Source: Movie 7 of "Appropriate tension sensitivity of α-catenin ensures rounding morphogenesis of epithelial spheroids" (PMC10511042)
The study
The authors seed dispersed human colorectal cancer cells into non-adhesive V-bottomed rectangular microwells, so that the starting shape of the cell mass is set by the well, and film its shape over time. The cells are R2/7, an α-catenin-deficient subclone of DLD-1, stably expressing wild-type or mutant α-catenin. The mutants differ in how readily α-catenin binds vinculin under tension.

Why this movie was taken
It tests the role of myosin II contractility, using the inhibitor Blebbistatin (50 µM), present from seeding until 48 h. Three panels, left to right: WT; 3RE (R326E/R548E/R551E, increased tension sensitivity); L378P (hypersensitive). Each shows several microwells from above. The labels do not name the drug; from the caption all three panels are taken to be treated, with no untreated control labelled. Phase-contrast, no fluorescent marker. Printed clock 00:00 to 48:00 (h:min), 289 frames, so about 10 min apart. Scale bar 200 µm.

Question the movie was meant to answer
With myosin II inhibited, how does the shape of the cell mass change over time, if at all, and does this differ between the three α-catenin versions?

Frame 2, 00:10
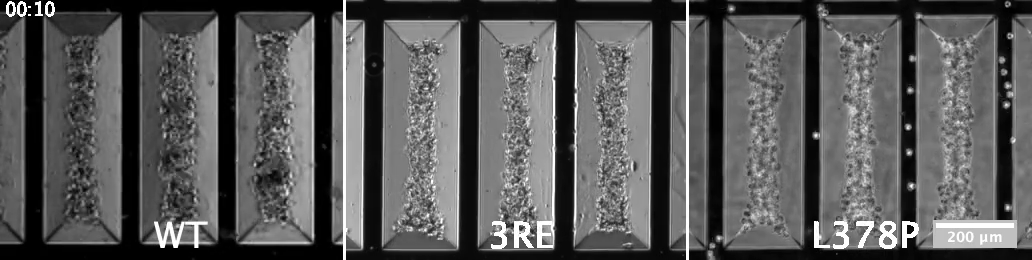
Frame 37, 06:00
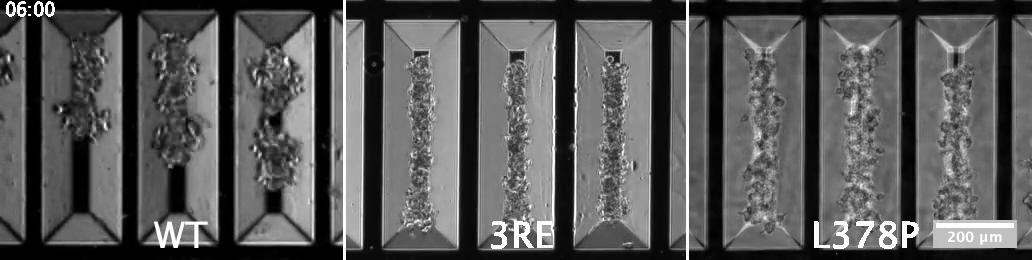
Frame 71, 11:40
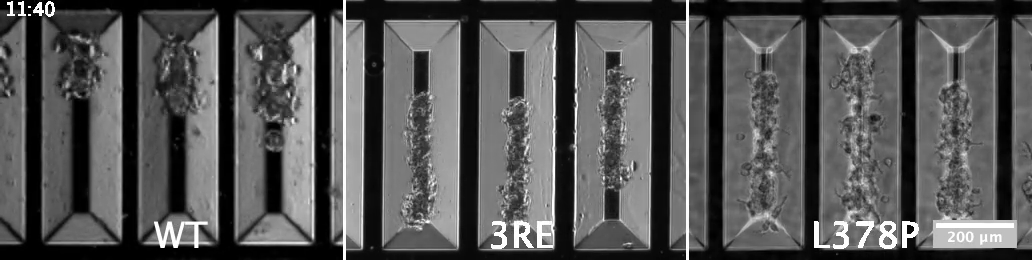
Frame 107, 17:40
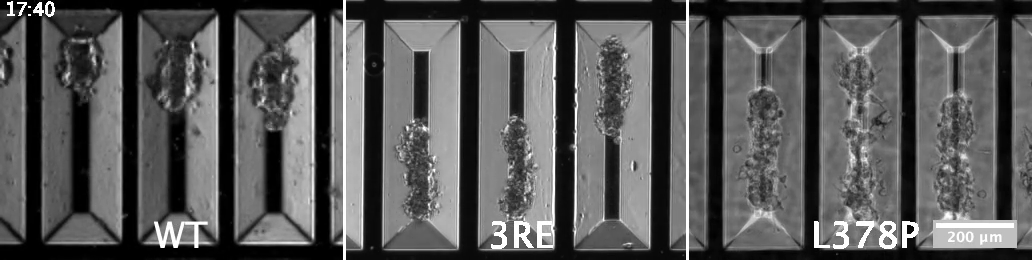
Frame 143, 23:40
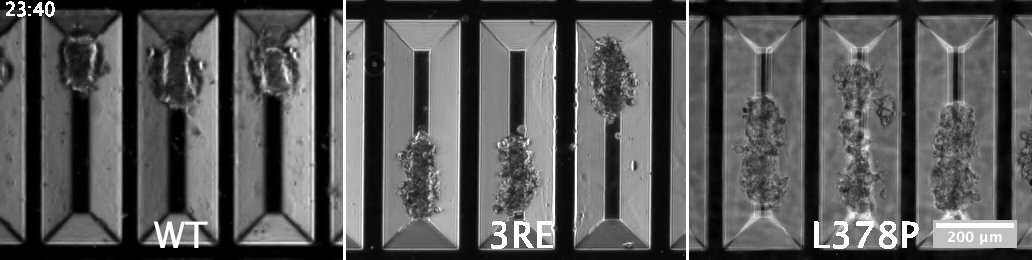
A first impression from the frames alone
A whole tissue frees itself from both ends and then travels along the groove. Seen: by 09:30-10:50 this mass has exposed groove at both ends. Its leading end, which had withdrawn from the end wall, then re-advances past the groove end by about 16:20 while the trailing end follows. Its centre shifts roughly 100 µm in some six hours, against the direction of its neighbours. Shortening alone cannot push a leading end outward. Inference: the mass may crawl collectively, using weak surface grip and actin protrusion with myosin II inhibited, after breaking symmetry.

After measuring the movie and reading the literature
A cell mass slides whole along its groove
With a myosin II inhibitor present, one of nine rods of cells let go of both ends of its groove and moved bodily about 125 µm along it; three of six masses measured in a movie without the drug also moved bodily, and why they move is untested.

What cannot be shown comes first: nothing here tests whether the mass drives itself. There is no actin, nuclear or traction signal, and protrusions are not resolvable.

What is seen is clear. In blebbistatin, one of nine masses, 3RE well 3, came free at both ends and then travelled. At 09:30 it spans 61-215 px of a groove running from about 51 to 220 px; by 17:40 it spans 37-139, its centre having moved about 128 µm. Walls stayed put. Four other wells measured over the main move shifted only 1-2 px, the other way.

Texture tracked inside the mass shows why shortening is not enough. Until about 10 h the two halves approach each other. Then the far end retracts while the near end holds. From about 14 to 16 h every tracked part moves one way, while some shortening continues, and the leading edge advances about 62 µm, over the groove end and onto the end wall. One correction: the deep 'withdrawal' near 10 h is partly the tip swinging sideways, like the swing-arm folding the authors describe.

The other movies make it ordinary. In Movie 4, without drug, three of six measured wells translate. A WT mass crosses its groove between about 10 and 16.5 h, leaving cells behind, and a DLD-1 mass goes back and forth. One of nine masses does so in Movie 5 and two of nine, by kymograph only, in Movie 9. Neither blebbistatin nor 3RE is required. None of six moves with actin drugs, but those masses fill their grooves, so this says little.

The third Movie 4 case speaks against crawling as a general account: a DLD-1 mass slid about 165 µm in 30 minutes with its shape unchanged. Passive slip therefore probably happens in these wells, and the 85 µm/h burst at frames 95-97 may be such a slip. Cells strung along grooves show some surface grip. I favour weak-adhesion motility at about even odds, with passive slip close behind.

The paper measures circularity. Fig. S4, for this experiment, shows stills and circularity only; Fig. 2 shows masses at shifting positions without comment. The authors already suggest actin-based amoeboid motility. Collective amoeboid migration in non-adhesive confinement is published (cited; not opened). What remains is one measured case under the inhibitor. Position tracking over all 42 wells per line, on a level stage with beads, would decide it.

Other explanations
1. Passive slip of a detached mass (tilt, local convection, or release of stored bending), about 38% as the main driver.
   For: untreated DLD-1 well 2 moves with unchanged shape from 121-197 to 48-121 px in frames 110-113, about 165 µm in 30 min (about 330 µm/h), and stops at the groove end. DLD-1 well 1 creeps one way and snaps back. All three DLD-1 masses end at the same end, as a tilt would give. Our own burst at frames 95-97.
   Against: most travel in 3RE3 is slow, and 3RE1 and 3RE2 end at the opposite end. They were still held there, so tilt is not excluded.

2. Asymmetric shortening toward an attached end, about 10% as the whole account. Fits frames 62-83 (near edge fixed); fails for frames 83-97, when that edge moves outward.

3. Stage drift, splice or field-wide flow, under 2%: walls steady, measured neighbours not co-moving.

4. Thickening and rising in the V: may add a few px at the outward edge, cannot move all internal features 13-23 px one way.

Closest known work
Nearest paper opened: PMC10511042 (the source). Same device, cells and drug; proposes actin-based amoeboid movement and correlated cell displacement as the cause of folding and rounding. Left as new: a position measurement of one mass travelling in blebbistatin, and the same type of travel without drug.

PMC12019219 (opened, two passages only): friction-guided migration without focal adhesions; proposes that cell clusters be tested in future. It cites PMC9524834.

PMC9524834, Pagès et al. 2022, 'Cell clusters adopt a collective amoeboid mode of migration in confined nonadhesive environments' (not opened; title). By title it covers the general kind. From memory only, it concerns colorectal cancer clusters and depends on actomyosin contractility; that contrast is a lead, not a checked difference.

PMC6308197 (search opening only): rod microtissues shrinking in non-adherent moulds.

'Running spheroids' on adhesive substrates: memory only, not found in two searches.

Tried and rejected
- Stage drift or splice: wall shift 1.2 px at most.
- Shared jolt: measured neighbours do not step at frames 95-97.
- Pure shortening: rejected by velocity profile.
- Drug- or mutation-specific effect: rejected by Movie 4 (3 of 6 wells measured).

Measurements against or weak:
- Rigid slide at about 330 µm/h in untreated DLD-1 well 2.
- Slip-like burst in 3RE3.
- Strain continues during translation, so not all displacement is travel.
- Two near-end windows in frames 62-74 gave inconsistent values (-16.3, +1.2) and are not used.
- 3RE3 edges are time-blurred by a 9-frame window.
- Movie 4 edges in a check used a 7-frame window; single-frame edges replaced them for DLD-1. WT1's trailing edge is contaminated by its cell trail.
- A debris check picked the crop edge and is void, so suspended-debris flow was not tested.
- The scale-bar search in a check hit the panel divider and was redone in a check.

